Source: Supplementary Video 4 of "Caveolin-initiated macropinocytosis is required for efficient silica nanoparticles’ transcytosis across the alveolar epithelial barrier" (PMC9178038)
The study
The authors give amorphous silica nanoparticles, which form agglomerates, to cultured alveolar epithelial cells (the A549 line and primary human cells, hAEC) and use several kinds of microscopy, inhibitors and RNA interference to study how the cells handle them.

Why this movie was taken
It is part of the description of nanoparticle compartments inside the cell. It shows a live primary hAEC; no inhibitor is mentioned. Red: fluorescent silica nanoparticles. Green: Alexa-488 wheat germ agglutinin, used here to label the trans-Golgi network (TGN); the paper calls the green spots TGN granules. The dye is also used in the paper to label plasma membrane. Single confocal plane about 0.4 µm deep, in the middle of the cell. Two panels show the same recording: left plain, right with tracks drawn over it (red lines for particles, green lines for TGN). The printed clock runs from 00:00 to 02:00, apparently min:sec; 25 frames, so about 5 s apart if evenly spaced. Scale bar 2 µm.

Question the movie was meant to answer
How do the nanoparticle compartments and the TGN granules move inside the cell, and is there any relation between their positions and paths?

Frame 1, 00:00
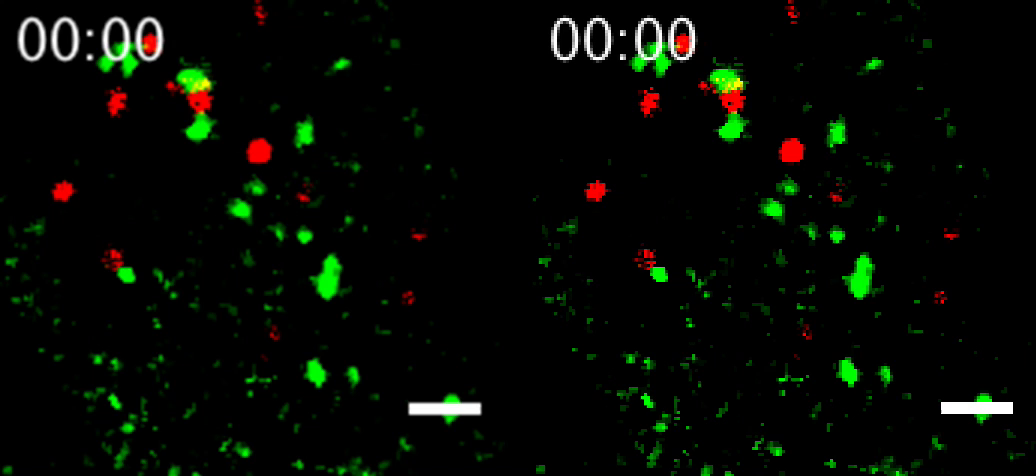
This primary alveolar epithelial cell has already taken up silica, and the question now is how the compartments holding it move relative to the secretory and sorting membranes. The wheat germ agglutinin binds sialic acid and N-acetylglucosamine on glycoproteins, so here it marks the TGN, where cargo is normally sorted into carriers bound for the plasma membrane, endosomes or lysosomes. The lectin also enters from the surface: in fibroblasts, internalised lectin filled vesicles carrying an early endosome marker but no TGN marker, while electron microscopy also found it in trans-Golgi cisternae (PMC11430300). Some granules here could therefore be endosomes. In other cells such organelles ride microtubules on kinesin and dynein between pauses; tracking over two minutes can show whether silica compartments do so, and whether they share paths with TGN granules.

At the start the two populations are mostly separate. The cell holds about a dozen silica spots, from faint specks to a compact, bright one about 0.6 µm across, probably a densely loaded vesicle, with no lectin signal around it. The largest TGN granule is about 1.3 µm long, with many finer puncta scattered through the cytoplasm. A few pairs touch: one silica compartment sits between two granules and partly overlaps one, and another abuts a granule. Within the resolution limit, that overlap could be close apposition rather than shared membrane, and one frame cannot separate tethering from chance meeting.

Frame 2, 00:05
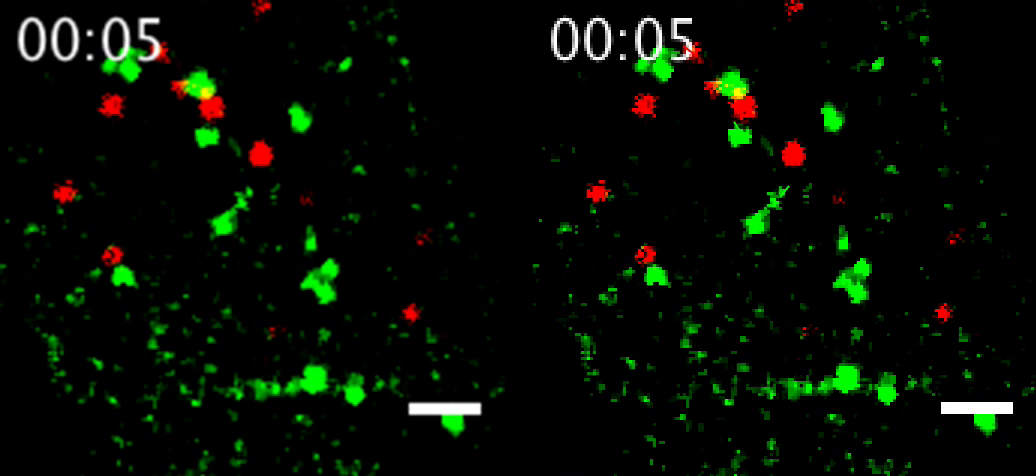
TGN membranes are changing shape while some already move. One granule moves about 0.6 µm in 5 s and now trails a thin strand toward where a smaller neighbour sat, so it is either drawing out a tubule or joining that neighbour. The large elongated granule now has three lobes, through deformation, partial separation or clustering of several vesicles. In other cells, motors pulling along microtubules produce such tubules. The row of lectin signal level with a lower granule is a straight band across much of the field, so it is probably scan noise rather than membrane.

Silica compartments are less uniform: the compact bright one moves only about 0.1 µm, while a faint one, far from any large granule, shifts about 0.45 µm and so can move without a TGN partner. The silica compartment between two granules and both its neighbours shift 0.2–0.4 µm the same way. Drift of the whole cell would not spare the bright compartment, so this favours local tethering or a shared track, though one step cannot establish it. The other touching pair also stays together, almost stationary.

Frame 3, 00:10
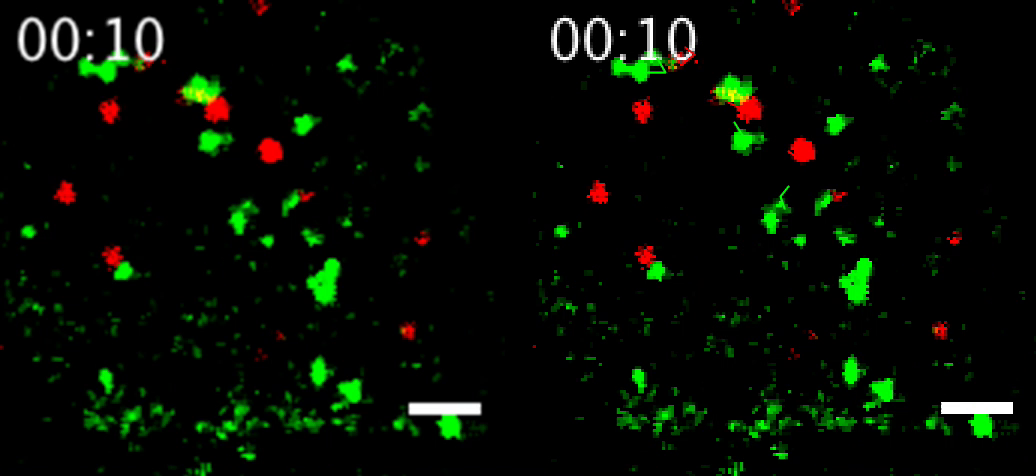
TGN membranes keep remodelling, while the silica compartments prove less stationary than they first seemed. The granule with the thin strand has shifted about 0.4 µm, partly toward the strand's tip, and become more compact, as if its body followed the extension or the strand was pulled back in. The three-lobed granule is now one nearly continuous mass, which favours deformation or clustering over separation, though not necessarily fusion. A band of fine lectin signal again crosses the field, at a different level, and reports scan noise rather than a change in membranes.

The compact silica compartment shifts about 0.3 µm, so it is not fixed in place, and the earlier contrast with its neighbours is weaker evidence for tethering. The faint silica compartment away from large granules advances another 0.5 µm in the same direction with only a lectin speck at its edge, which suggests directed transport of its own. The touching trio still stays together, and silica overlap with its upper granule has spread, probably because the second, smaller compartment beside it moved in. An elongated lectin-positive structure now abuts a nearly stationary faint silica spot. It could have arrived within the plane or entered this 0.4 µm slice from above or below.

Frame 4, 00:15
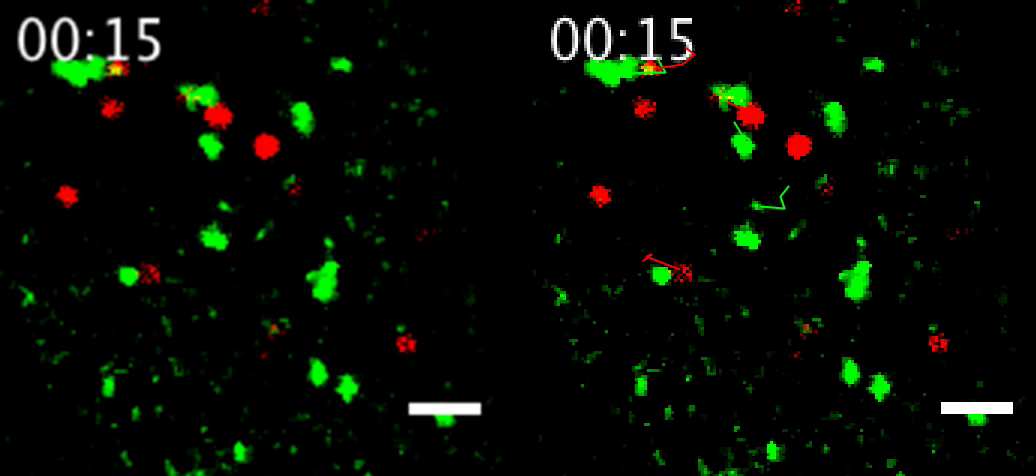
Silica compartments and TGN granules now show coordinated movement. The large granule near the top and the silica compartment behind it travel about 0.6-0.7 µm the same way, and their overlap increases. A shared microtubule or a tether would explain this; the overlap could also be early membrane exchange, but apposition below the resolution limit looks the same.

The other bright touching pair behaves differently: the silica compartment moves about 1.2 µm to the opposite side of its granule, which shifts only about 0.2 µm, and ends still adjacent to it. If this is one compartment, as its track assumes, it was moved independently while staying close, so a rigid link is unlikely. Its dimmer signal suggests it is partly leaving the plane.

The trio remains together. The strand granule's body now lies about 0.9 µm away from a small lectin-positive piece. The track follows that piece, but it began on the smaller neighbour seen at 00:00, so two neighbours parting is at least as likely as a carrier leaving its parent.

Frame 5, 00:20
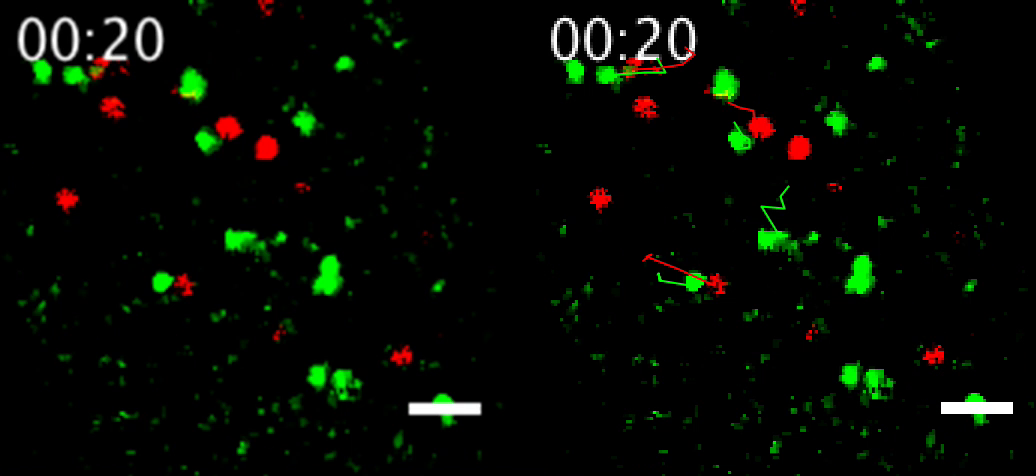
A silica compartment and its TGN granule now travel as a pair: the two members of the lower pair each move about 1 µm the same way and keep nearly the same spacing, while the compact silica compartment barely moves, ruling out whole-field drift. The silica moved in this direction one step earlier, so the granule may be following along the same track, or a flexible tether may have been pulled taut. The silica compartment away from large granules also keeps going, by about 0.4 µm in each of the last two steps, so steady movement does not require such a partner.

The trio has broken up. Its bright silica compartment and upper granule move about 0.4 µm apart in opposite directions, and the silica now touches the lower granule. That contact was therefore reversible, not completed fusion, although the upper granule keeps a faint silica spot at its edge.

The large upper granule has parted into two bodies, by fission or the separation of clustered vesicles, with silica still beside the nearer one.

The strand granule's track now passes from the small piece to the larger body, and the piece is no longer distinct; it may have rejoined the body or left the plane.

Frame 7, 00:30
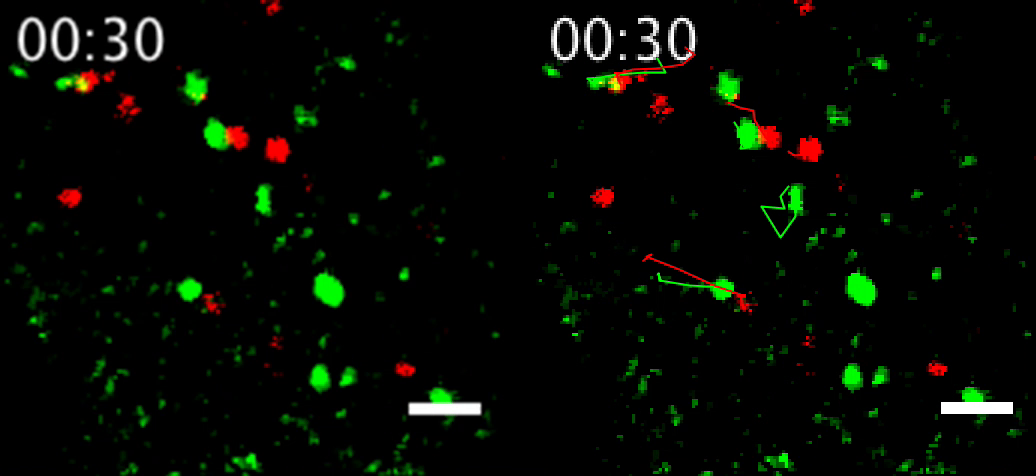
The lower silica-TGN pair keeps travelling as a unit: granule and silica advance about 0.8-0.9 µm over 10 s in the earlier direction, still side by side, while another silica compartment, with no granule beside it, hardly moves. Their speed is roughly half that of the previous step. The silica still leads, which fits a shared track or loose tether, but does not distinguish them.

The silica compartment that has been moving alone ends its run at 00:25, after about 2.2 µm in 25 s in nearly one direction, touching a small lectin body; at 00:30 that body is gone and the silica has stopped.

The strand granule reverses, travelling about 1.3 µm and ending elongated along its path, near where its small neighbour first lay. Probably opposing motors alternate, although its shrinking then regrowing outline allows movement through the plane or replacement by a neighbour.

Near the top, silica first overlaps the nearer TGN body more strongly, then shifts partly back as that body dims and stretches away; the farther body moves off too. Continued separation favours two independent carriers.

In the former trio, silica and lower granule part slightly, then touch again. The compact silica shifts about 0.3 µm in roughly the same direction as this silica, so local cytoplasmic movement may contribute to their shared displacement.

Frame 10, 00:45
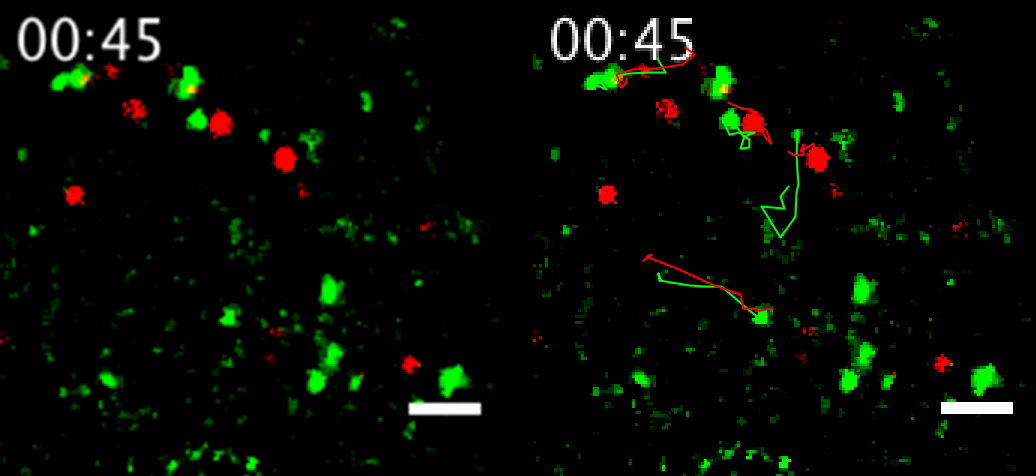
TGN granules are now dividing and sending out carriers. The large central granule, compact at first, becomes angular, then draws into two bodies joined by a thin strand; by 00:45 the smaller body has travelled on and touches a lower granule about 1.8 µm from its parent. This suggests that a stretched membrane was pulled apart, although a hidden second vesicle remains possible. In other cells, myosin II together with the kinesin KIF20A helps Rab6 carriers pinch off the TGN (PMC5665954); neither is labelled here. No silica accompanies it, so such movement does not require a silica partner.

In the lower pair, the granule advances about 1 µm in 5 s onto the silica's last position, then nearly stops. Following the silica's path favours a shared track; the silica itself fades, probably leaving the plane.

In the former trio, silica shifts first and its granule catches up, both moving about 0.6 µm. The compact silica moves the opposite way, which weakens my suggestion of local cytoplasmic flow and favours coupling.

The strand granule's track ends at a small spot beside the compact silica, but a faint spot was already there, so this may be a track switch.

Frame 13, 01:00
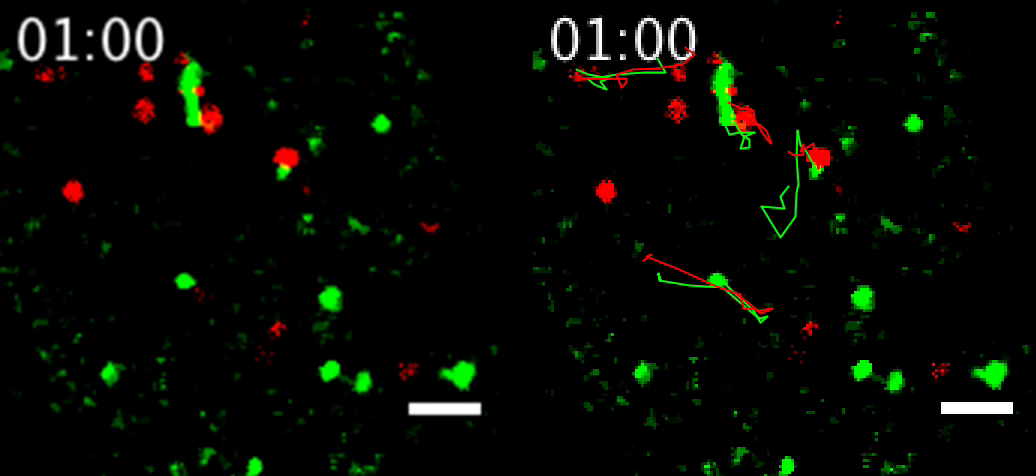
TGN granules now join as well as divide, and the travelling silica-TGN pair reverses. In the lower pair, the granule lingers for about 10 s, then runs roughly 1.3 µm in 5 s back along its outward path. A faint silica spot reappears close behind it. If it is the same silica, it lies on the same side of the granule as before, so the old leader now trails simply because the direction has reversed. This favours a common track with a switch in the direction of pull, perhaps plus a loose link.

In the former trio, the lower granule and the one above it close up into a continuous rod about 1.8 µm long, with silica at its side and end. That suggests fusion, although end-to-end alignment would look the same. The carrier shed earlier also merges in outline with the granule it touched.

A small TGN granule shifts from one side of the almost stationary compact silica to another, still touching, so contact need not be rigid. In the upper pair, overlap strengthens, then lectin signal nearly vanishes while dim silica moves on by about 1 µm: the granule has separated or left the plane. A smaller silica spot near this pair appears about 1 µm closer to the former trio, probably after moving there.

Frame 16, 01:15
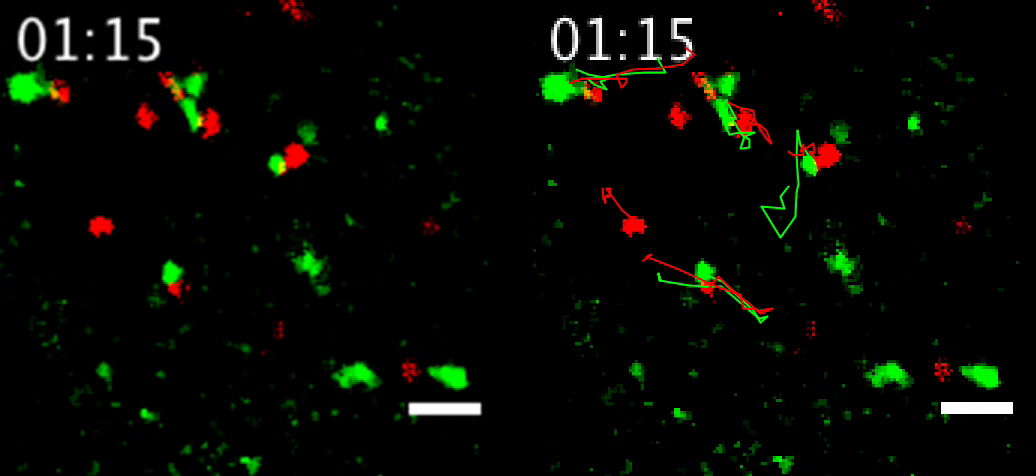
Another silica compartment now moves without a TGN partner. One that had rested until 01:05 travels about 1.3 µm in 10 s in a nearly straight line with no granule beside it. The 0.9 µm step followed by a shorter one suggests a motor-driven run, so coupling to TGN is not needed for transport. A smaller silica spot approaches the former trio, about 0.8 µm in 15 s, and ends partly overlapping its upper lectin body.

In the trio itself, the rod narrows and parts into two bodies at 01:10, with a small silica spot at the break, and they touch again at 01:15, while the larger silica stays against the lower body. This weakens my fusion reading: the rod was more likely aligned granules, though brief fusion followed by fission remains possible.

The lower granule runs on for another 0.7 µm in 5 s, then slips back about 0.25 µm and stops. Its silica brightens, probably re-entering the plane, and settles beside the granule, which favours persistent association. In the upper pair, a large granule reappears abutting the dim silica; if it is the same one, it had left the plane.

Two silica-free granules close into one arc, by fusion or clustering. The large central granule, near rest until 01:10, moves about 0.9 µm and becomes ragged.

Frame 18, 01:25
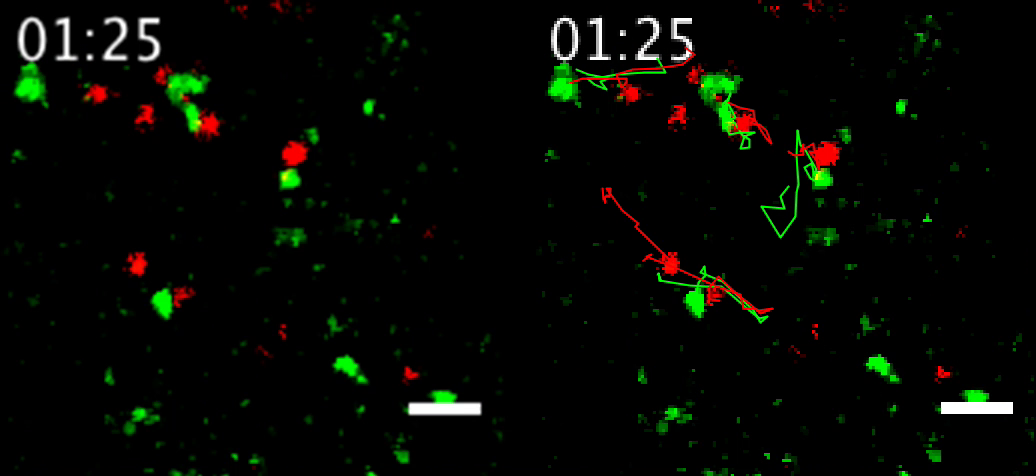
Contact with a TGN granule proves loose and reversible. In the upper pair, the granule hardly moves while the silica leaves it, running about 1 µm in 5 s back along its earlier path with only a faint lectin speck. The two are probably moved independently.

The silica that ran alone pauses for 5 s, then runs about 1.6 µm onto the path the lower pair used earlier. Pause-and-run motion and a reused route fit a shared or crossing track. In the lower pair, the granule extends a thin tubule about 0.6 µm long, then its body advances roughly that way as the tubule disappears. Its silica shifts less but stays in contact.

A granule slides around the stationary compact silica, keeping a small silica overlap at its edge. The faint silica spot that had lain near the compact one since the start is no longer seen apart, so it may be this second compartment. In the former trio, the lectin bodies join, then nearly part again. The silica-free arc splits and closes up within 10 s, so clustering now looks likelier than fusion. The large central granule moves another 0.7 µm, then fades, breaking up or leaving the plane.

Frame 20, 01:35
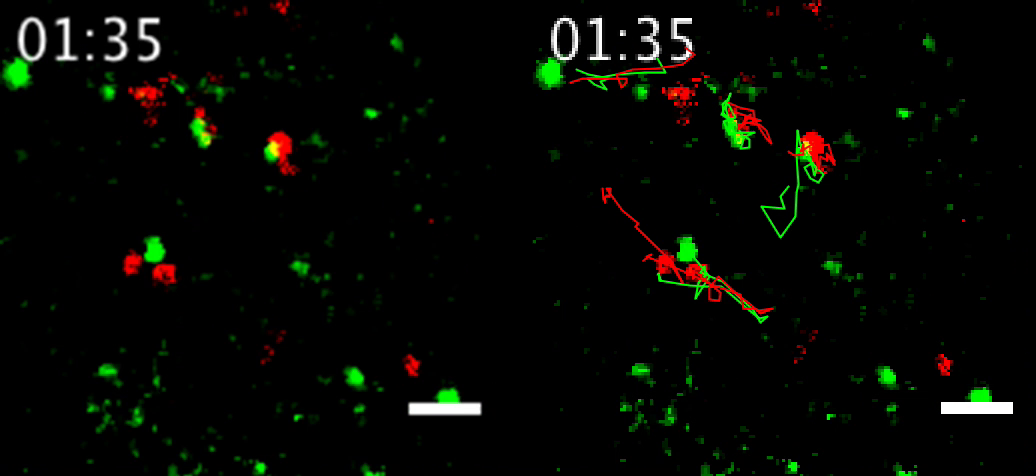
The lower TGN granule again leads its silica, as on the return run at 01:00. It moves about 0.9 µm while its dim silica stays, then a similar distance as that silica, brighter again, catches up. The silica compartment that arrived alone also closes in, then shifts back about 0.7 µm in the second step, roughly alongside the other two, so the granule ends beside two silica compartments. Other organelles stay put or move differently, so whole-cell drift is unlikely. Shared tracks fit, perhaps with loose contacts, but chance convergence remains possible.

In the upper pair, the silica runs a further 1.3 µm or so to reach another silica compartment, while the granule steps 0.5 µm the opposite way, strengthening the case for independent transport. Around the compact silica, the granule at 01:30 holds a silica spot within its outline, then slides about 0.8 µm and overlaps the compact silica more strongly. A small silica spot is left near the granule's former site, so that overlap came from a second silica compartment and was not a lasting union. In the former trio, the upper lectin body splits and fades to specks while the lower body and its silica shrink, probably partly by leaving the plane.

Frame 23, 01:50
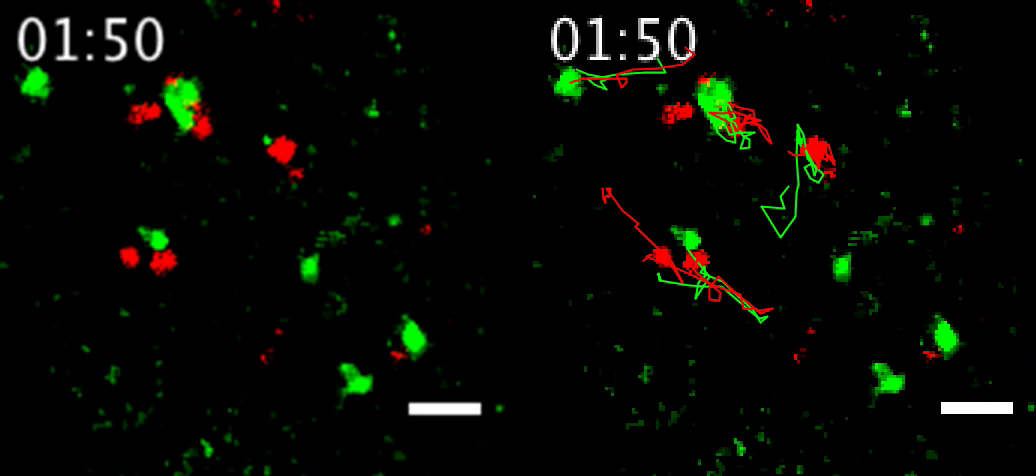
TGN granules and silica compartments now show two contrasting states: quiet companionship and independent passage. The lower granule and its two silica compartments have stopped running. All three shift only about 0.2-0.3 µm in 15 s, while the granule keeps a dim extension on the side away from the silica, probably a tubule or small neighbour. Staying together through this pause makes chance convergence less likely.

Elsewhere, a silica-free granule accelerates from near rest to about 1.3 µm in 5 s, ending against a silica spot that shifts only about 0.4 µm and dims. Meeting silica therefore need not produce joint transport.

In the former trio, a second lectin body appears, enlarges and closes up with the first into a mass about 1.5 µm long, with silica along its edges. Given the earlier reversals, clustering is as likely as fusion. The granule overlapping the compact silica slides off within 5 s, so their overlap ends, and over the next 5 s it draws about 0.5 µm further away; by 01:50 only a small lectin spot touches the compact silica. The small silica spot stays beside it, again suggesting a separate compartment. The upper granule reverses by about 0.6 µm.

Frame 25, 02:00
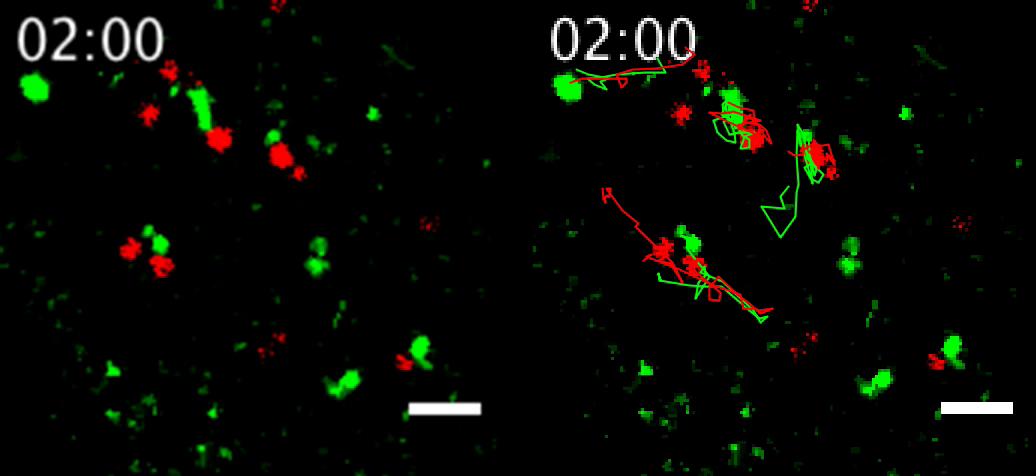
Silica compartments end the recording touching TGN granules but mostly not merged with them. In the former trio, the lectin mass narrows to a rod about 1.2 µm long. Silica first overlaps its lower end, then sits at the tip about 0.5 µm further on with the overlap nearly gone, which argues against stable fusion. A granule is again beside the compact silica after no clear lectin signal 5 s earlier, so its absence may have been a brief exit from the plane. The fast granule has slowed and still touches the silica spot it met at 01:50, a contact that has lasted about 10 s.

The lower group stays together with little movement, and its dim extension now looks like a separate small body. A silica-free granule stretches and becomes two lobes, probably dividing, though clustered vesicles remain possible.

Across two minutes, the organelles show recurrent contact, partly shared paths and independent runs. Shared microtubule or actin tracks with loose, reversible tethers would explain this, but neither tracks nor tethers were imaged, and the few drawn tracks may favour associated pairs. Cargo exchange remains untested.

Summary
In this primary alveolar cell, silica compartments and TGN granules behave as mostly separate organelles that meet, part and sometimes travel together. At 00:00 a few pairs already touch. Between 00:10 and 00:30 the upper and lower pairs move jointly, while another silica compartment runs about 2.2 µm in 25 s with no large granule beside it. The lower granule goes about 3 µm out by 00:45, then turns back around 01:00 with silica again beside it. Runs of roughly 1 µm in 5 s, pauses and reversals fit motor transport, on microtubules, actin or both; neither was imaged. A second lone silica waits for about a minute, runs without a granule from 01:05 and joins the lower pair by 01:35. The compact silica stays within about 1 µm while lectin granules come and go beside it. TGN granules also stretch, split and close up; the clearest division ends at 00:45. At 02:00 silica touches granules with almost no overlap, so lasting fusion with lectin-positive membrane is unlikely.

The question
The movie answers this partly. Both populations alternate pauses with directed runs, and some are clearly related. The authors' legend counts four of five tracked silica compartments as moving with a TGN granule. The lower pair is the strongest case: over the 17 steps in which both members are visible, their displacements correlate at about 0.7, against about 0 to 0.2 between that granule and other silica. In the former trio, silica stays within about 1 µm of the lower granule, but over the 8 steps where the two can be separated their displacements are not correlated, so staying close is better supported there than moving together. The upper pair moves in parallel at first; its lectin signal disappears around 00:55, and the members found together again at 01:10, if the same, part at 01:25. The relation is not obligatory: two silica compartments run alone (00:00-00:25 and 01:05-01:25), the first of them outside the tracked set, and many granules lack silica. Overlap comes and goes (00:15, 01:30, 02:00), which favours apposition over merging. One plane with 5 s steps cannot reveal tethers or cargo exchange, and the lectin may mark endosomes too (PMC11430300).

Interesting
The leader in the lower pair changes only because the direction does. From 00:15 on, silica stays on one side of its granule, so it leads outward and trails on the return and at 01:35. This fits a loose link or a common track, and does not by itself show separate motors. Moderately sure; image in three dimensions at faster rates with tracks labelled. Microtubules are not the only candidate: in the authors' A549 recording with the myosin II inhibitor blebbistatin, silica and Rab6A granules barely move, so compare blebbistatin with nocodazole in this cell type.

Contacts slide. A granule shifts around the compact silica between 01:00 and 01:35, at 01:30 holding a smaller silica spot within its outline and 5 s later leaving one near its former site. This could be a fluid membrane contact, overlap in depth, or successive different granules. Low to moderate confidence; photoactivate a single granule carrying a TGN protein, and look for contact sites by correlative electron microscopy.

The compact silica and the similarly large, bright silica of the former trio stay local, while dimmer compartments run. Heavy loading might limit movement, but enlarging lysosomes in other cells slowed their diffusion without slowing active transport (PMC3908945), so an anchor or a different identity is as likely. Low confidence; relate silica load to displacement across many cells, with LAMP1 and Rab markers.

